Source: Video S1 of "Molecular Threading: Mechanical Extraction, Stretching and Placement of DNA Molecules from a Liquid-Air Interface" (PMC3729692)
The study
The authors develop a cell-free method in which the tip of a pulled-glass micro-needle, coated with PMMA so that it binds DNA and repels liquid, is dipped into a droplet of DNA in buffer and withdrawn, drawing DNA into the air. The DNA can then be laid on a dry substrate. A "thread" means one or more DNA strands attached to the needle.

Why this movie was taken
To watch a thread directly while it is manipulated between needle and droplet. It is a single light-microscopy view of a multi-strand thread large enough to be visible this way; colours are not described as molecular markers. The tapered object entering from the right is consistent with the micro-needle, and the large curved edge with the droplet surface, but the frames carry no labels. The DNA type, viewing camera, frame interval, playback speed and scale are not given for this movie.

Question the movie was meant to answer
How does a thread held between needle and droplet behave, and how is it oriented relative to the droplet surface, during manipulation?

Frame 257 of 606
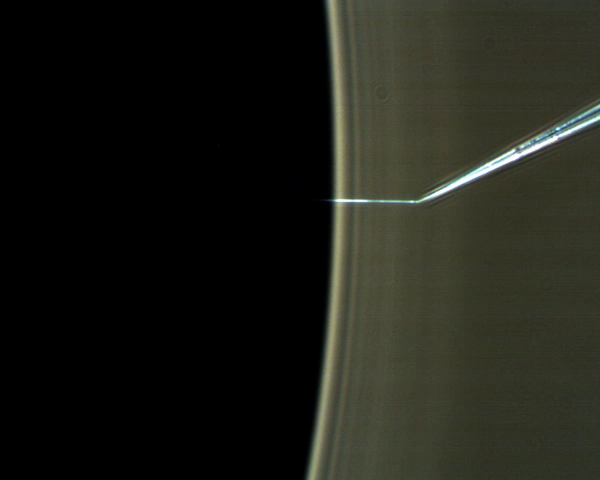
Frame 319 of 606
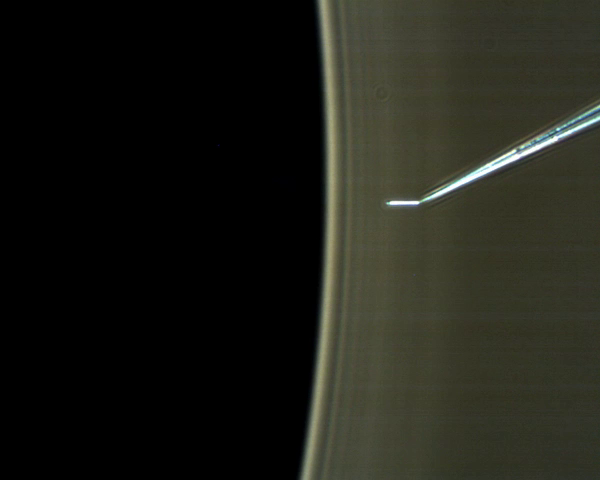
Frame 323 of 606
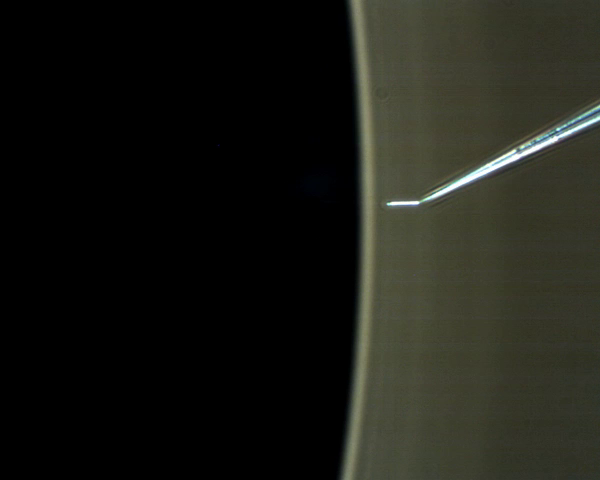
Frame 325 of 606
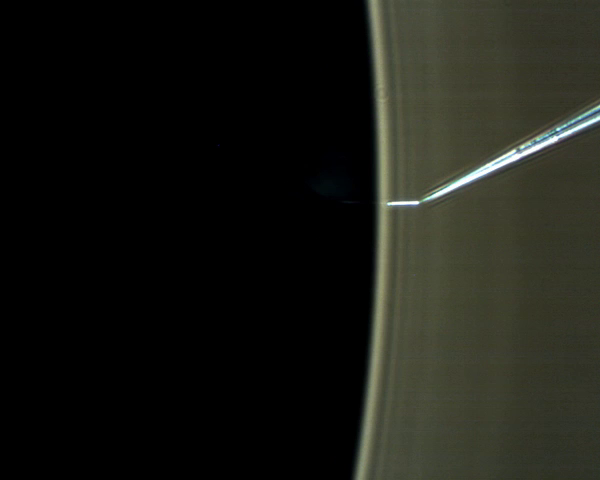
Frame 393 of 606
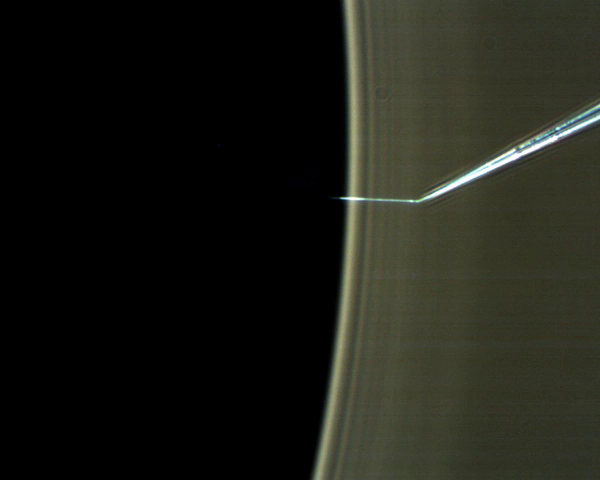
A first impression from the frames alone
The freed DNA contracts more than recoil from overstretched duplex could explain. Seen: the span at frame 294 becomes a straight rod about a third as long, and by the notes the rod then shortens by about another sixth. Known: duplex DNA overstretches by at most about 70%, so recoil to its ordinary contour length would leave well over half of the span. Inference: if all the DNA stayed on the needle, its strands must also fold, coil or slide past one another into a compact bundle. Capillary compaction in a wet film, gel-like entanglement or drying are candidates. A break partway along the span, with the remainder lost to the droplet, is the main alternative.

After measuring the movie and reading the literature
Freed DNA thread collapses to a short rod
In the one release this movie shows, a DNA bundle stretched between a needle and a droplet leaves the liquid and becomes, within two frames, a straight rod about a third as long, and it is a thin thread again after touching the liquid; the source paper already describes this un-stretching and re-stretching, but how much DNA stayed on the needle is not known.

The tests this claim most needs could not be run: there is no second release, no DNA label, no scale, and the rod is saturated. The count is one event of one.

Seen: a DNA thread is held between a glass needle and a droplet. As the droplet is drawn away the air span reaches 113 px at frame 299. In the next kept frame the thread has left the droplet and a straight, bright rod of 36.8 px stands on the needle. It shortens to 31.1 px at frame 319 and 30.3 px at 325. The first reader's observation is correct. Tilt out of the image plane is unlikely, because the length hardly changes while the angle does, and while the rod crosses the droplet edge.

Where it let go is less certain. No stub is left on the droplet, the rod is at least 2.5 times brighter per pixel than the thread was, and its free end is brighter than its base in 11 of 13 frames. These favour the end slipping out of the meniscus. But a check over the whole movie weakened other signs: a bright spot at the surface and a wide edge distortion occur in many frames without release (192 and 31 of 275); only the brightness at 299 is rare, 2 of 275. After the dip the re-formed thread, up to 90 px long, was dimmer by 8-16% in 6 of 6 matched span bins. That is far from a two-thirds loss, yet light is not mass and fresh DNA could have joined. A mid-span break is not excluded.

The interpretation is weaker than the observation. Three-fold shortening exceeds release of duplex overstretching, but untensioned DNA coils rather than resting at contour length, as the source introduction says, and the DNA type is unstated. Strong contraction is expected. The straight rod is less obvious; capillary bundling and stiffening on drying could account for it, by inference.

The paper states the essential event where it cites this movie: pulled out of the meniscus, the thread un-stretches, stays on the needle, and can be re-stretched. It gives no ratio, rod shape or slow phase in the text read or in Figs 1-5, S1-S3 and S6, and says the degree of stretching is not completely understood. What is left as new is a measurement of one described event. Labelled, calibrated repeats at set humidity would separate whole-thread compaction from partial loss.

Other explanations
1. Break partway along the span, rest lost to the droplet (about 20%, raised after). For: a one-third piece fits by itself; the moment lies between kept frames; surface node not specific; dimmer thread after the dip. Against: no remnant on the droplet (but it could be drawn in at once), rod much brighter per px. Not excluded.
2. Foreshortening, rod out of the image plane (about 5%). For: single view, in-plane angle moves. Against: needs about 70 degrees of tilt with the rod sharp; length 30-31 px while angle varies and while it crosses the droplet edge.
3. A liquid column rather than DNA (about 3%). For: residual water is plausible. Against: stays a straight rod from 301 to 331, no drop.
4. Splice, display or saturation artefact (under 2%). Saturation widens the rod but cannot shorten it; needle and droplet edge are continuous.

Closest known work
Nearest: PMC3729692, the source (opened): same event, un-stretching out of the meniscus and reversible re-stretching. Left as new: only the measured ratio, straight bright rod and slow further shortening, from one event.
PMC6473708 (passages opened): single duplex molecules recoil to a coil after force is removed, in liquid; not bundles in air.
PMC6223938 (passages opened): receding drop edge stretches DNA and evaporating capillaries press strands into bundles; ends fixed, no release.
PMC6444744 (passages opened): held DNA bundles are stiffer when drier; no release.
PMC11724298 (abstract only): duplex overstretching; no bundle, air or release.

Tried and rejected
Node growth and meniscus distortion as signs of slip-out: dropped as main evidence, since 192 of 275 and 31 of 275 other frames match them; only the brightness at 299 is rare, 2 of 275. Integrated light as DNA mass: rejected because of clipping and shape- and water-dependent scattering. Thread spots as strain markers: the spot near 410.8 moved to 409.9 and that near 382 to 377.8 while the span rose from 75 to 114 px, which would mean mostly DNA paid out of the droplet, but one may be a lighting band and the other is near the needle; not relied on. Spots in the rod: lost to saturation. Searches for DNA drawn into air returned only the source as relevant; checks nothing relevant; a check only work on DNA condensation in solution. The search covers only the openly licensed titles and abstracts.

